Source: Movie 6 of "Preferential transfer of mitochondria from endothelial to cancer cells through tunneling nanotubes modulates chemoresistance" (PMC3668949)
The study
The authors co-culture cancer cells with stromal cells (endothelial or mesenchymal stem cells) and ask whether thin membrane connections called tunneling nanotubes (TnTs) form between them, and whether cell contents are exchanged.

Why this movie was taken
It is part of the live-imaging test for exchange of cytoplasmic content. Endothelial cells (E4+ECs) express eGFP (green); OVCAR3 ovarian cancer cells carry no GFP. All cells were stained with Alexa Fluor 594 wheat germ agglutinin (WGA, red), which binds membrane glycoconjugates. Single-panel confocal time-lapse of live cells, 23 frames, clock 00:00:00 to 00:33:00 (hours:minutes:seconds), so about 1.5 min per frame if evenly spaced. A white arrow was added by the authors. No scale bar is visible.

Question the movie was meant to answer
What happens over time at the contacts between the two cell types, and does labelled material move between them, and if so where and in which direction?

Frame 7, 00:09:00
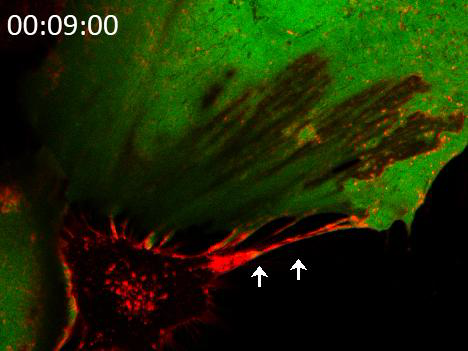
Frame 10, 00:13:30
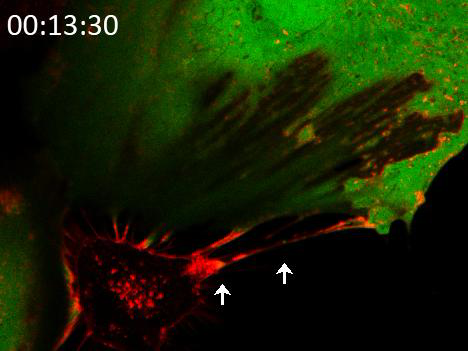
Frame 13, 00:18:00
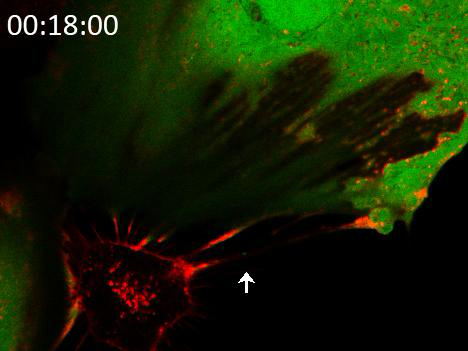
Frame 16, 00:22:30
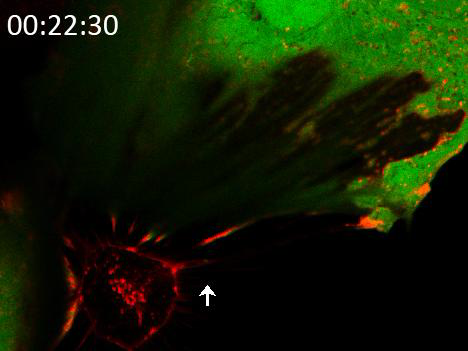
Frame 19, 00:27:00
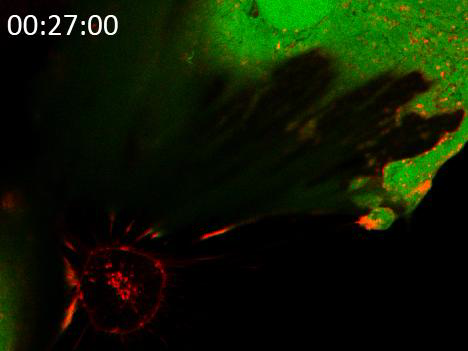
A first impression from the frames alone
An eGFP spot travels toward the cancer cell with a rise-then-fall speed, overtaking the pull of the receding tip. Seen: a compact eGFP spot with little matching WGA emerges midway on the tether by 12:00. It lags the arm tip at first, moves fastest at about 16:30-19:30, then slows near the cell corner and is last seen at 22:30. It does not visibly reverse. Uniform stretching between a moving tip and a fixed far end cannot carry a bead faster than the tip (established mechanics). Inference: either something is added to stretching (motor transport, flow inside the strand), or the strand is slipping at its endothelial end. The fast phase coincides with fading of the mid-tether and thickening of WGA at the endothelial corner, so gradual release is a strong rival to active cargo transport.

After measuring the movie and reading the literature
Green dot mostly rides its moving strand
In one movie, one tiny green dot slides toward a retracting cancer cell faster than that cell's tip; for the three frame intervals where two other marks on the same strand could be followed, they moved just as far, so the dot was carried by the strand then, while its later fast step remains unexplained.

This rests on one spot on one strand in one movie, and the decisive test, spot against strand in the fastest phase, cannot be made from this compressed file.

As the cancer cell rounds and withdraws its arm, a thinning bundle joins it to the endothelial corner. A compact GFP spot on that bundle, present in frames 8-16, moves only toward the cancer cell, with steps of 6, 11, 13, 18, 17.5, 12 and 10 px per 1.5 min. The GFP patch at the arm tip moves 10, 9, 7.5 and 8 px over frames 9-13. The field drifts by no more than 0.2 px. The rise and fall in speed, and the overtaking of the tip, are confirmed.

The first reader argued that outrunning the tip means transport, flow or slip must be added to stretching. But the tip is not the only reference. Two other marks on the strand, between tip and spot, also outrun the tip: over frames 10-13 they move 39 and 42 px, the spot 40, the tip 25. In 3 of 3 intervals the spot stays 26-30 px from the nearer mark and 40-45 px from the farther one. There the spot rides a strand whose cancer-side part is shortening. Why it shortens is untested; reeling into the rounding cell is an inference.

Some measurements go against carriage over the whole path. Between frames 9 and 10 the spacings grow by 3-5 px. Between frames 13 and 14 the spot moves 17 px while the nearest peaks move about 7-10, and between 14 and 15 a weak red bump stays at x=206 while the spot advances 12 px. These peaks are faint, merge with the cell corner and lie by a codec block edge, so relative motion at 18:00-21:00 is neither shown nor excluded. I put mainly passive carriage at 65%.

Release at the endothelial end predicts distal material moving toward the cancer cell. Instead the WGA front recedes toward the endothelium while the GFP lobe stays still, and a faint bead does the same in frames 14-17. A late break from about frame 17 is possible.

The paper describes such movies as dye moving along a nanotube from stromal to cancer cells, without speeds or a strand reference; Figure 3 contains no frame of this movie. No other opened movie repeats the event; S6 shows a WGA bead with almost no GFP. By duration and content, this file is probably the MCF7 movie. The value is a caution: movement toward a cell is not transport along a nanotube unless the strand itself is shown to be still.

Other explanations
1. Transport or fluid flow relative to the strand wall (about 17%). For: the tip gap shrinks, and at frames 13-15 the spot appears to gain on weak local peaks. Against: 3 of 3 intervals of frames 10-13 show no net gain on two marks.
2. Slip or release at the endothelial end as main cause (about 12%). For: mid-strand WGA fades; from about frame 17 the strand looks detached and more horizontal. Against: in frames 10-17 distal WGA front and bead move toward the endothelium, not leftward. A bundle with one slipping strand, or a late break, is not excluded.
3. Strand crossing a shifting focal plane (about 4%). For: the section or brightness does change, with the left endothelial area dimming. Against: constant spacing to two marks over frames 10-13.
4. Tracking or codec artefact for the spot (under 2%). Codec blocks do make faint mid-strand detail unreliable.

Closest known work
Nearest opened: PMC3668949 (source, main text passages and Figure 3). Same: GFP moving along strands toward cancer cells. New here: step-by-step speed, and two reference marks on the strand showing that 3 intervals need no transport.
PMC4476149 (opened, passages): motile granules in endothelial nanotubes and in retraction fibres, and the difficulty of separating the two; differs in cargo and in having no speed comparison in the passages read.
PMC6334941 (opened, passages): theory of a particle in a membrane tube of fixed length; differs because here the strand moves.
PMC13410376 (opened, passages): amoebal nanotubes with gondolas; no local strand-motion test in the passages read.
PMC276063, Cramer & Mitchison 1997 (NOT opened; title seen): rearward flow of nodules during mitotic cell rounding; probably the closest kind, by title only.
Searches 27-29 and 33-35 showed no paper with this speed profile.

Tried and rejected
Segment cross-correlation: several intervals at the search limit or locked to codec blocks, so peak tracking was used. Apparently stationary WGA mark at x about 296-301 (frames 10-13): not used, though taken at face value it would say the distal strand is still while the spot moves, which fits a strand stretching there; it lies inside a 16-px block and jumps later. Spot without WGA: undecidable (chroma smearing). S6 as a replicate: rejected, bead G 0-28 against R 73-157, and tracking less secure after about frame 31. Drift and duplicated frames: excluded. Not runnable: raw data, z-stacks, drug tests.

